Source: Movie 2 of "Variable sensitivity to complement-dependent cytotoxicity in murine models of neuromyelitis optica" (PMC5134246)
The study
The authors work on mouse models of neuromyelitis optica, in which human serum is added as the source of human complement (HC). They test how mouse neurons, astrocytes, differentiated oligodendrocytes and oligodendrocyte progenitor cells (OPCs) respond to HC, in single-cell-type cultures, mixed cultures and cerebellar slices.

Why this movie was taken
It follows a purified culture of mouse OPCs, without other cell types deliberately added, treated with 5% HC. IncuCyte live imaging, 10x objective, single panel: phase contrast (grey) overlaid with red fluorescence from DRAQ7, a dye that labels the nuclei of dead cells. There is no untreated control in this view. The legend says 15 min intervals for 24 h; the clock in this file runs from 0:00 to 8:40 (h:min) over 18 frames, about 30 min per frame. Field 1.54 x 0.97 mm; scale bar 300 µm.

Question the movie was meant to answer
Does HC alone affect the shape or survival of OPCs in pure culture and, if so, when and in how many cells?

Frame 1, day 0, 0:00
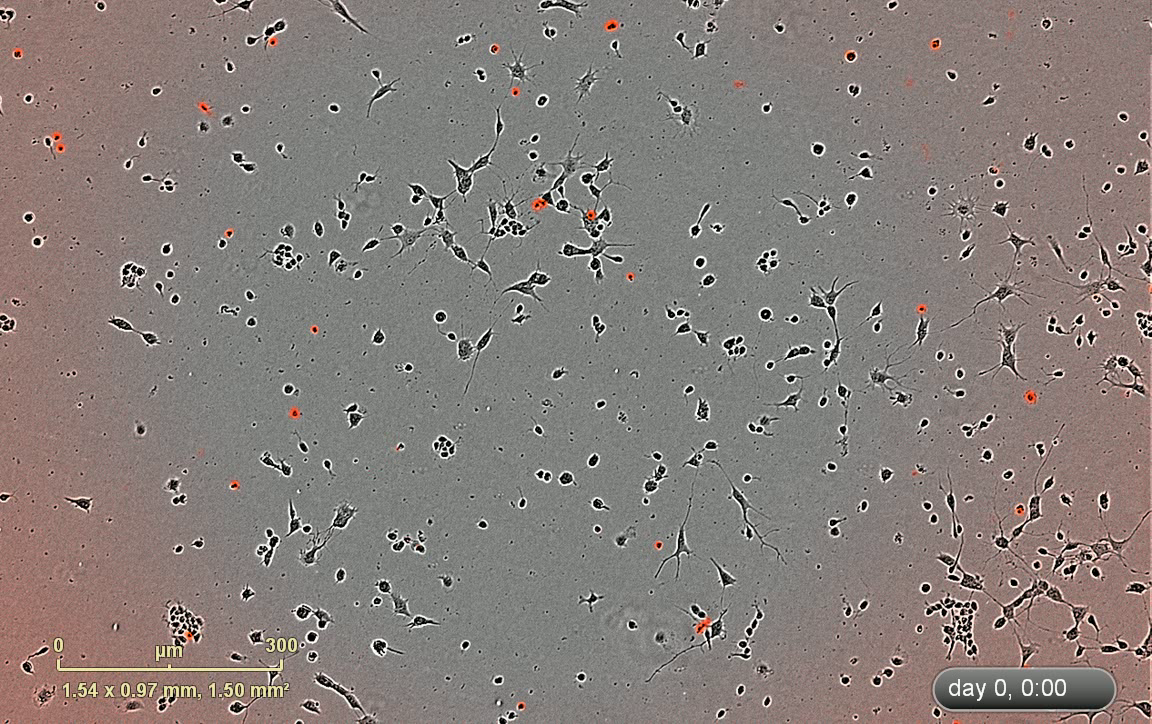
Oligodendrocyte progenitor cells (OPCs) are the brain's dividing, migratory source of myelinating cells. They extend fine, motile processes from a small body, and their survival depends on an intact plasma membrane. Complement threatens that membrane: once activated on a cell surface, the cascade can end in C5b-9 pores, which let in calcium and water and can lyse the cell. Nucleated cells resist with surface regulators such as CD55, CD59 and, in rodents, Crry, but mouse regulators may restrain human complement poorly. With no other cell type or antibody deliberately added, this culture asks whether 5% HC alone is enough to injure OPCs. DRAQ7 enters only cells whose membrane has failed, so it reports late death, after any early change in shape.

At the start most cells exclude DRAQ7. Many are bipolar or multipolar with long, intact processes, some linked into small networks, as expected of attached progenitors. Many others are small and round, single or in tight clusters; these could be poorly attached, dividing or already stressed, and shape alone cannot separate these. Some two dozen scattered DRAQ7-positive cells or fragments, probably casualties of purification and plating, set the baseline for death (the diffuse edge signal is uneven background).

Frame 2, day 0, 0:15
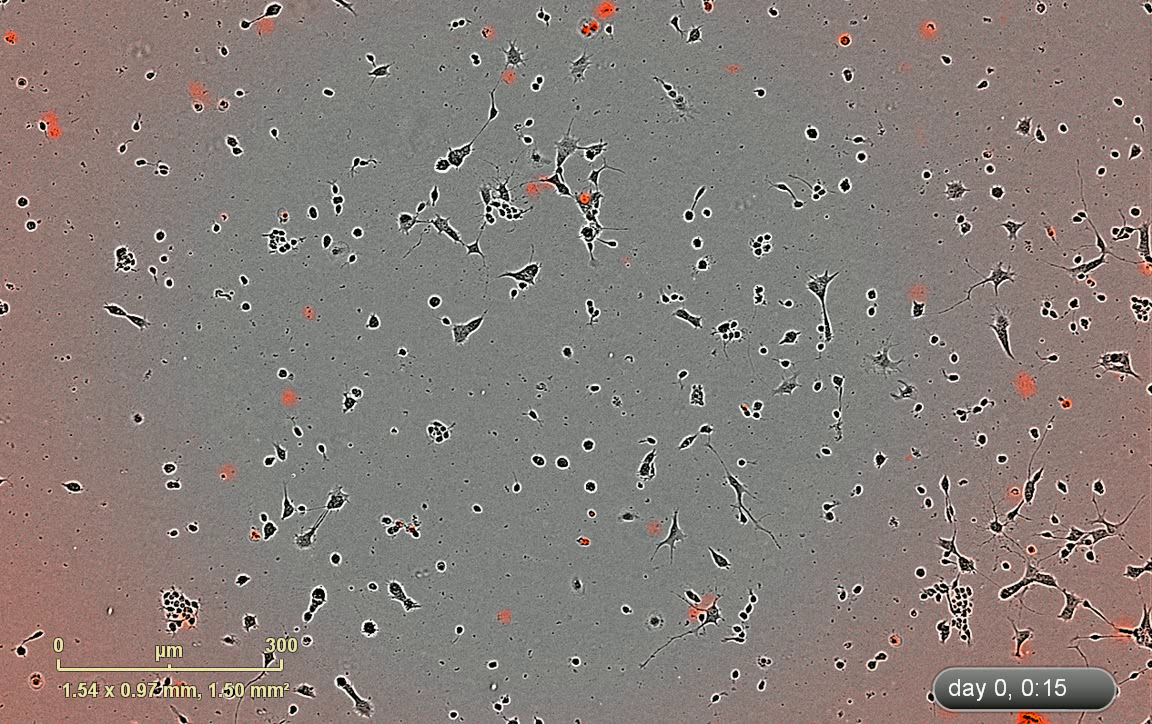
Many OPCs pull in and reshape their processes within this first 15 min, before most show any membrane failure. Among the larger branched cells toward the right, one long multipolar cell draws up into a tapered body, another shortens to a compact one, and parts of the network thicken as neighbours bunch together. Others keep long processes, so the response is uneven. Such speed suggests actomyosin contraction, possibly driven by calcium entry through sublytic C5b-9. Serum lipids such as LPA, or handling, could do the same, and there is no control here to separate them.

Death is also starting: several compact, sharply labelled DRAQ7-positive cells appear, mostly small round ones, some inside clusters, perhaps the already fragile population. Meanwhile many nuclei that were dead at the start become broad, faint halos. Because new ones stay sharp, defocus alone is unlikely; dead chromatin may be dispersing, perhaps through serum nucleases, or the corpses may be lifting off.

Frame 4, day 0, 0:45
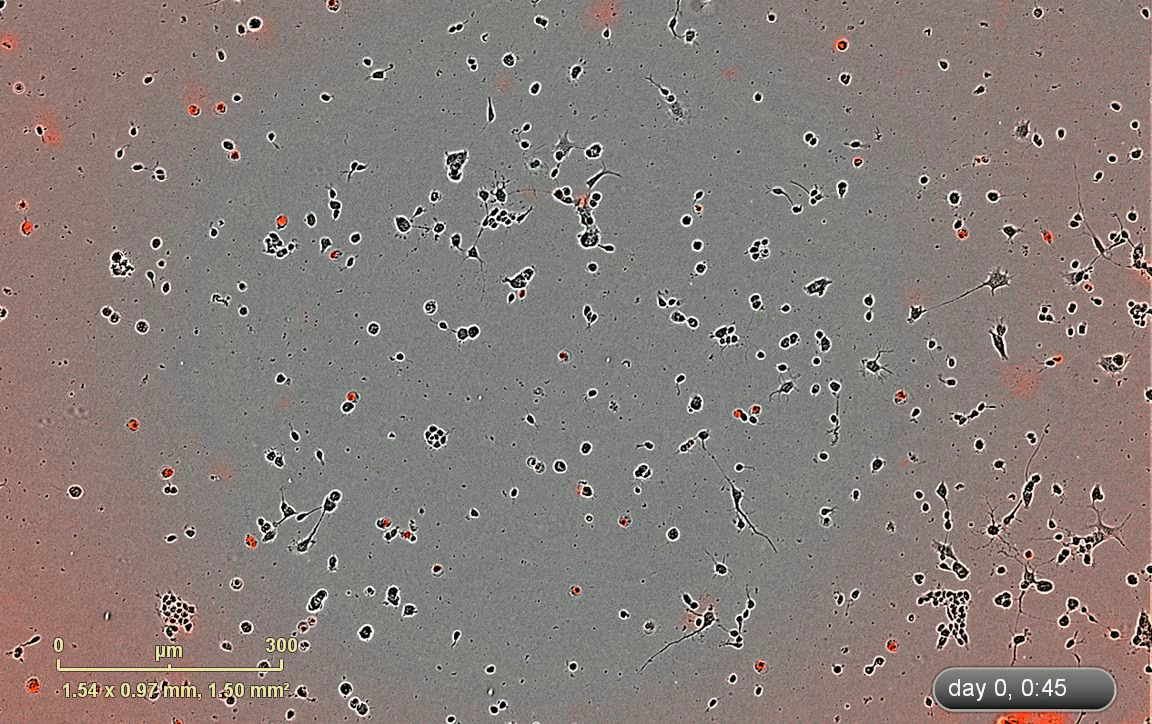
The OPCs' shape change has become a widespread collapse, with membrane failure following in only a minority. Spread and bipolar cells across the culture withdraw their processes and round up. One long-tailed cell at right-centre shortens steadily over two 15 min steps into a compact body, and the broad cells of the lower-right network draw apart into round bodies. Rounding this synchronous is unlikely to be mitosis. A surviving process, now pulled straight between two cells, fits contraction under tension, and loss of adhesion probably contributes.

Most rounded cells still exclude DRAQ7, so they have not yet lysed, although sublytic C5b-9 could already be disturbing their calcium and cytoskeleton. New DRAQ7-positive cells are scattered throughout. At least one was a spiky, attached cell at 0:15 that had rounded and admitted dye by 0:30, so death is not confined to the initially round population. Some stellate and long bipolar cells hold their shape, perhaps through better complement regulation or stronger attachment.

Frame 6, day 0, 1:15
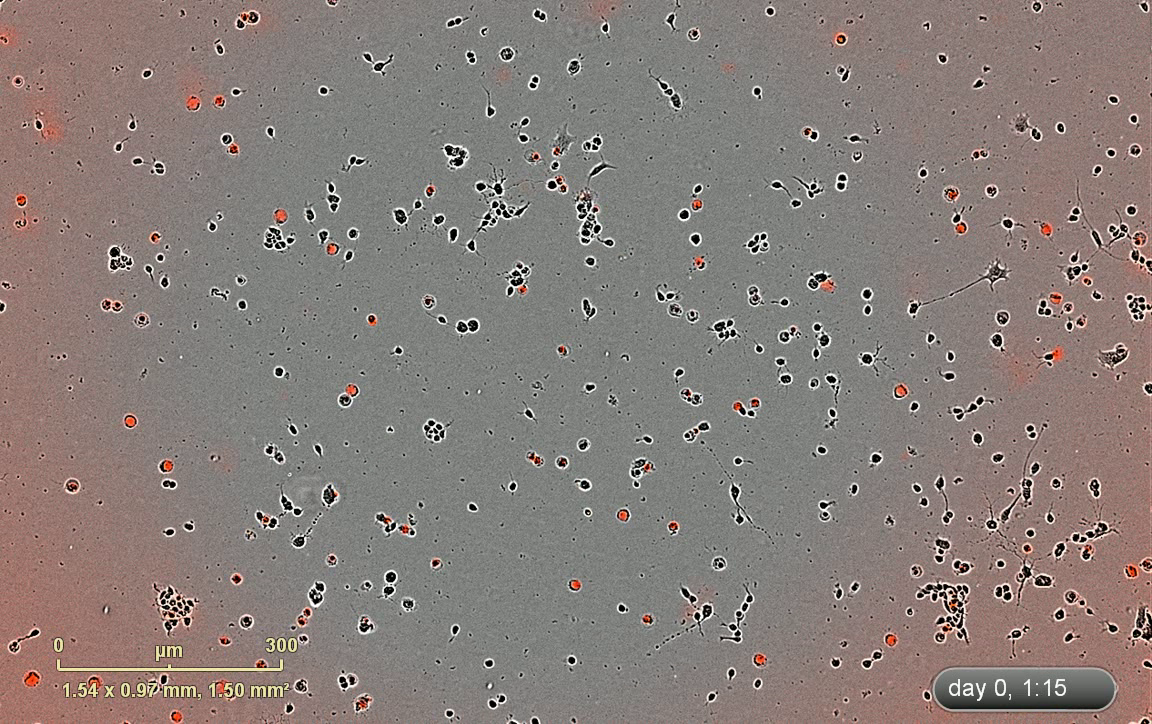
Membrane failure is now catching up with the shape collapse: DRAQ7-positive OPCs are clearly more numerous by 1:15, although most cells still exclude the dye. New ones appear among single cells, pairs and the large lower-right cluster. A spread patch right of centre rounds up by 1:00, and by 1:15 a DRAQ7-positive cell lies among its round bodies, consistent with retraction before lysis. Several newly positive cells look enlarged and paler in phase contrast, which suggests swelling and loss of cytoplasm, as expected of pore-driven lysis, though other necrosis would look similar.

Remaining processes are also failing. Long processes on the central bipolar cell and on two lower cells turn into strings of beads, probably from calcium-driven cytoskeletal breakdown or local swelling. The broad lower-right cell pulls in its sheet, leaving thin strands that may be retraction fibres. A stellate cell keeps its taut link to its neighbour, so susceptibility remains uneven.

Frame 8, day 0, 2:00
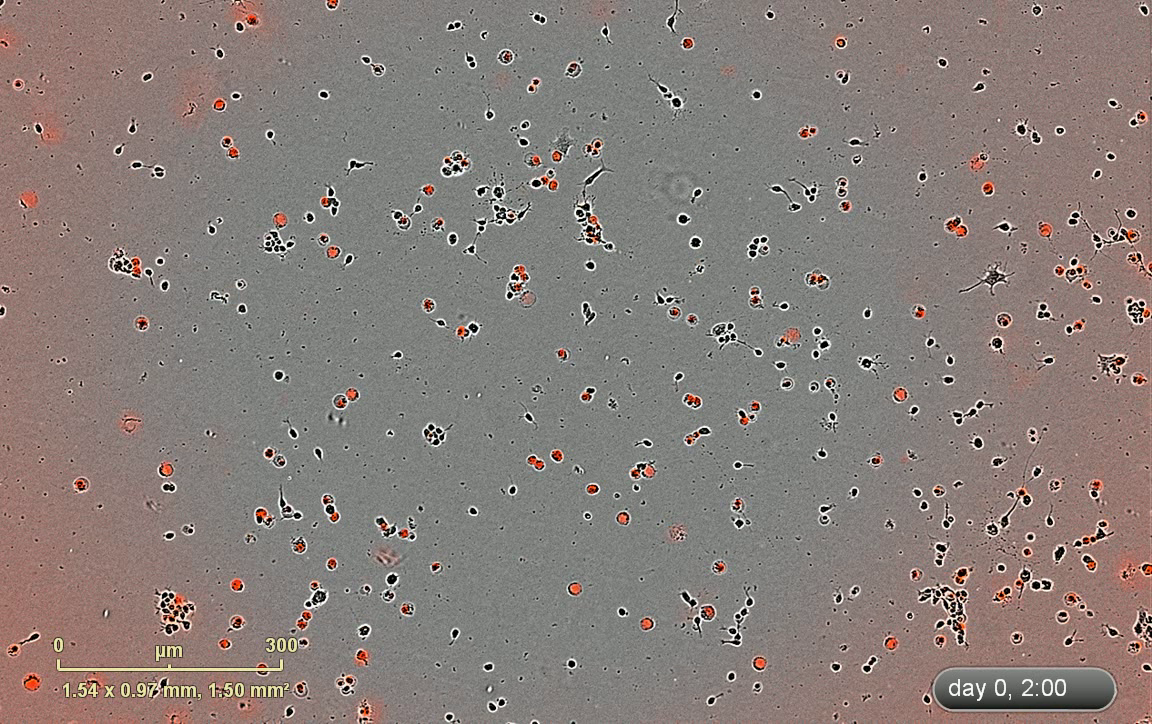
Lysis is now spreading through cells that had already collapsed. DRAQ7-positive OPCs increase markedly by 2:00, singly and within clusters, though many still exclude the dye. The stellate cell's tethered neighbour shows the order: by 1:30 their link has parted and the neighbour is rounder and paler, and by 2:00 it is clearly DRAQ7-positive. The central bipolar cell loses its beaded processes and becomes a round, DRAQ7-positive body. Beading therefore preceded death here, and swelling fits water entry through C5b-9 pores, although other necrosis remains possible.

The lower-right network is breaking into dotted remnants, probably because calcium-activated proteases such as calpain cut its cytoskeleton. The broad cell nearby shrinks to a ragged clump containing DRAQ7 signal. Some dead nuclei spread into faint patches, so counting sharp nuclei at one moment underestimates cumulative death. The stellate cell survives with a shortened process, and a few branched cells also persist, perhaps better protected from complement.

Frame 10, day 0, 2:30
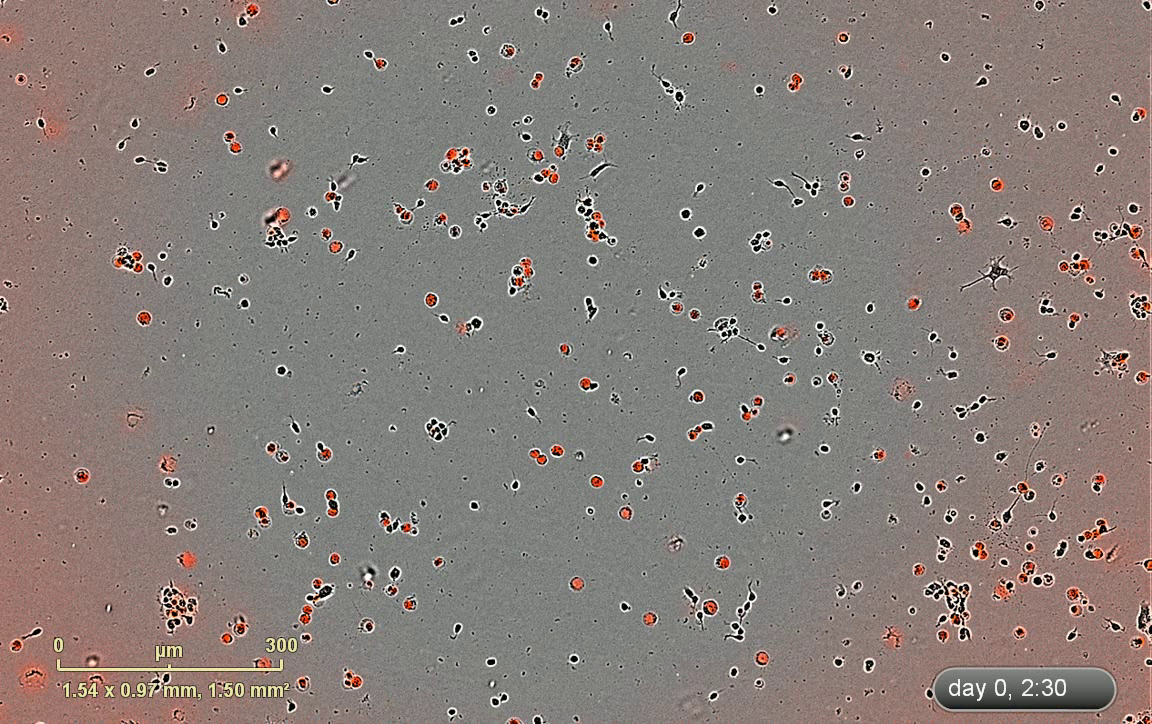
OPC lysis continues, with membrane failure reaching more of the cells that had held out while the earliest corpses break up. One rounded cell below the stellate cell shows how abrupt the last step can be: at 2:15 it is compact and excludes DRAQ7, and by 2:30 it is larger, paler and clearly positive. That fits sudden osmotic swelling through C5b-9 pores, although other necrosis could look the same. The large cluster at upper centre gains DRAQ7 signal in several members, whereas other tight clusters remain almost dye-free, so packing alone does not decide survival.

Several cells that were sharp, round and positive at 2:00 have become ragged, faint remnants, including one of a left-centre pair. Its positive partner leaves, and a similar large DRAQ7-positive body now lies against a small tapered cell just below, probably the drifted partner; the tapered body itself remains distinct and dark. Loosened corpses can therefore move, and blurred, DRAQ7-positive bodies floating above the focal plane support detachment as well as chromatin dispersal as routes by which dead cells leave the count. The stellate cell keeps its processes and excludes dye, probably from stronger complement control or less deposition.

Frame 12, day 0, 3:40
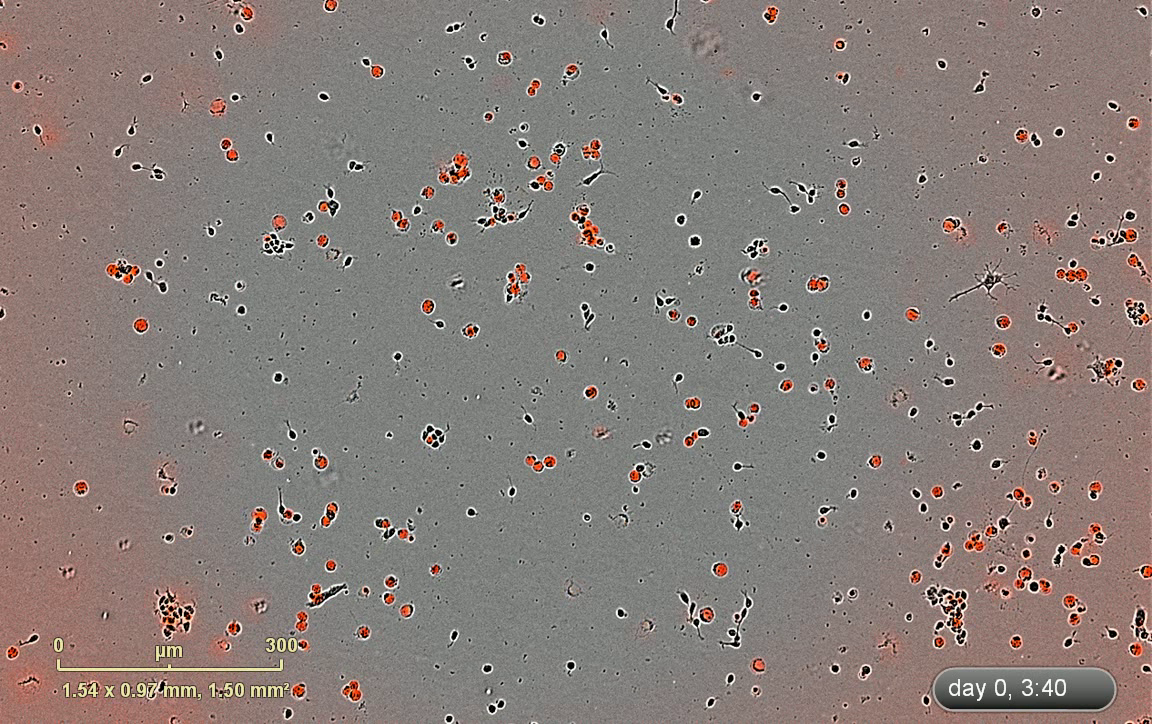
New lysis continues through the rounded OPCs, but dead nuclei are also being lost, so the number of DRAQ7-positive bodies rises less than cumulative death. One small spiky cell right of centre repeats the earlier sequence: it excludes DRAQ7 at 2:30, is rounder but still dye-free at 2:45, and is swollen and positive by 3:40. More members of the upper-centre clusters also admit dye. Meanwhile several round, positive cells in the lower centre become pale, ragged ghosts with little DRAQ7, probably because leaky membranes let chromatin disperse or be digested by serum nucleases.

The survivors are not simply inert. A cell in the lower left, compact at 2:30, elongates into a broad, textured body beside DRAQ7-positive neighbours, which suggests renewed spreading and a working cytoskeleton. The stellate cell keeps its processes, and many small round cells still exclude dye. Sublytic injury may be repairable in some, perhaps by shedding C5b-9 pores, or deposition may vary between cells; nothing here measures either.

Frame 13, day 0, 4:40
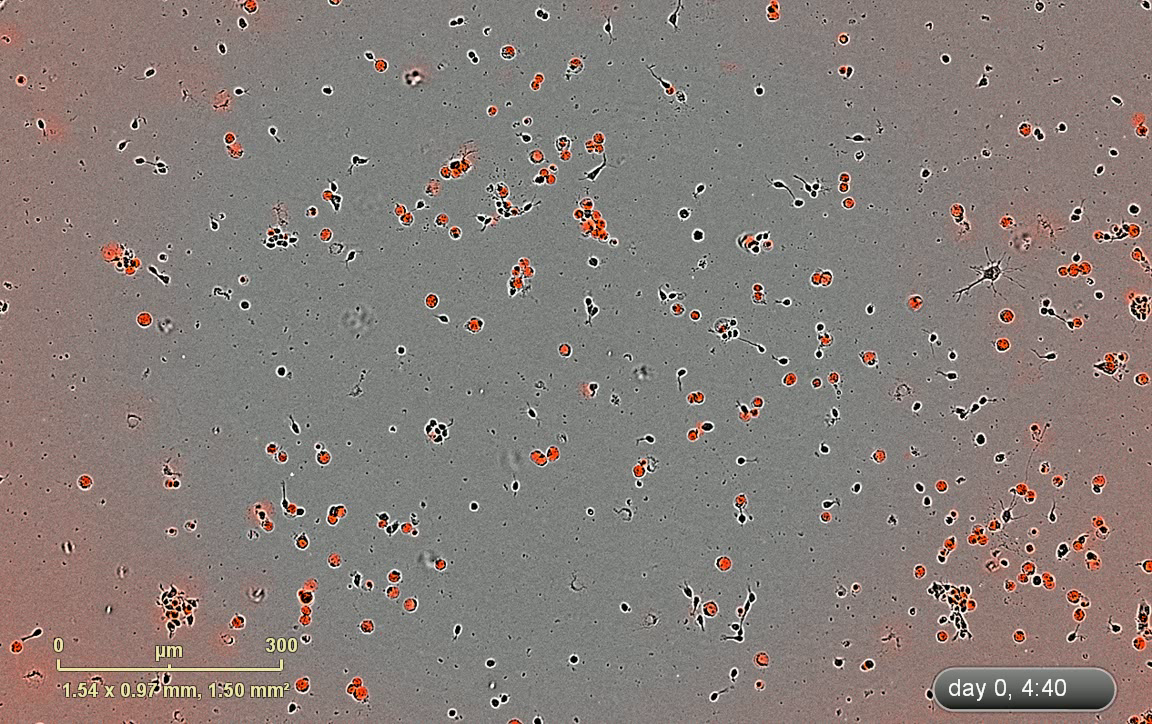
Lysis is slowing while surviving OPCs rebuild their processes, so early collapse is not always a commitment to death. The stellate cell lengthens and branches its arms, and a compact, spiky cell in the lower-right network sends out a new crown of processes beside DRAQ7-positive neighbours. Several small dye-free cells gain or lengthen thin tails. Such outgrowth needs a working actin and microtubule system, so calcium balance and membrane integrity have probably recovered in these cells, perhaps by shedding C5b-9 as complement is consumed. Recovery from handling would look similar.

Death has not stopped: a few small cells in the right half, and more members of the upper-centre and lower-right clusters, take up DRAQ7. Most sharp positive nuclei, however, were already present at 3:40. The broad lower-left cell has lost its elongated form. A round, dark body with DRAQ7 signal in or beneath it now sits among the corpses there, and a small spiky cell has appeared nearby. Either could be the same cell, so it has rounded up or moved, and its fate is uncertain.

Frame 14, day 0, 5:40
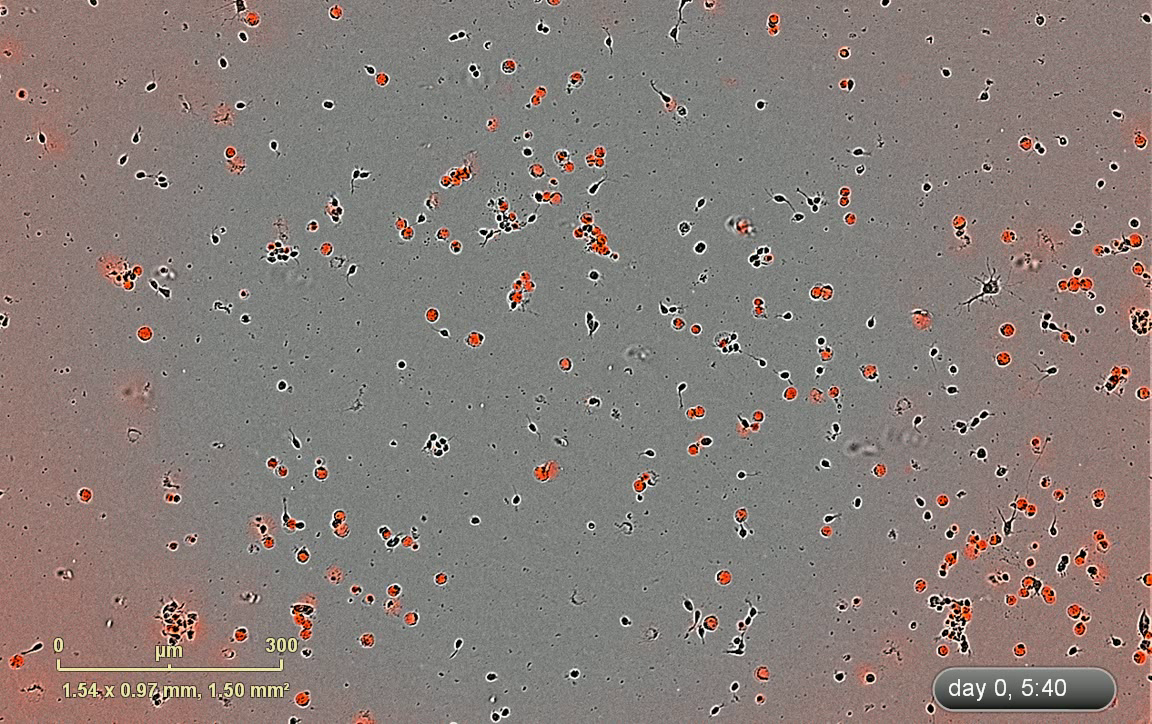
The acute wave of lysis has nearly run its course: most dye-free OPCs at 4:40 still exclude DRAQ7 an hour later, and I can find few clear new positives. One is at the lower left, where a round, DRAQ7-positive body now lies near where the small spiky cell had been, probably that cell after late lysis. Terminal complement components may be depleted or inactivated, or the remaining cells may be the better-protected ones; without a control, the fading of handling stress is also possible.

Survivors keep remodelling. A textured, elongated cell again lies across the lower-left corpses, so the broad cell probably rounded or moved and then spread again. The spiky cell in the lower-right network replaces its short crown with fewer, longer arms, and the stellate cell thickens its main branched process while losing some fine ones. A round, dye-free cell wedged among DRAQ7-positive neighbours puts out short processes, so a lysed neighbour does not doom it. Still, most survivors remain small and round or short-tailed, so recovery of shape is partial.

Corpses meanwhile decay: the sharp nucleus below and left of the stellate cell becomes a diffuse patch, as do several others, probably as chromatin disperses. A stable positive count would therefore still underestimate cumulative death.

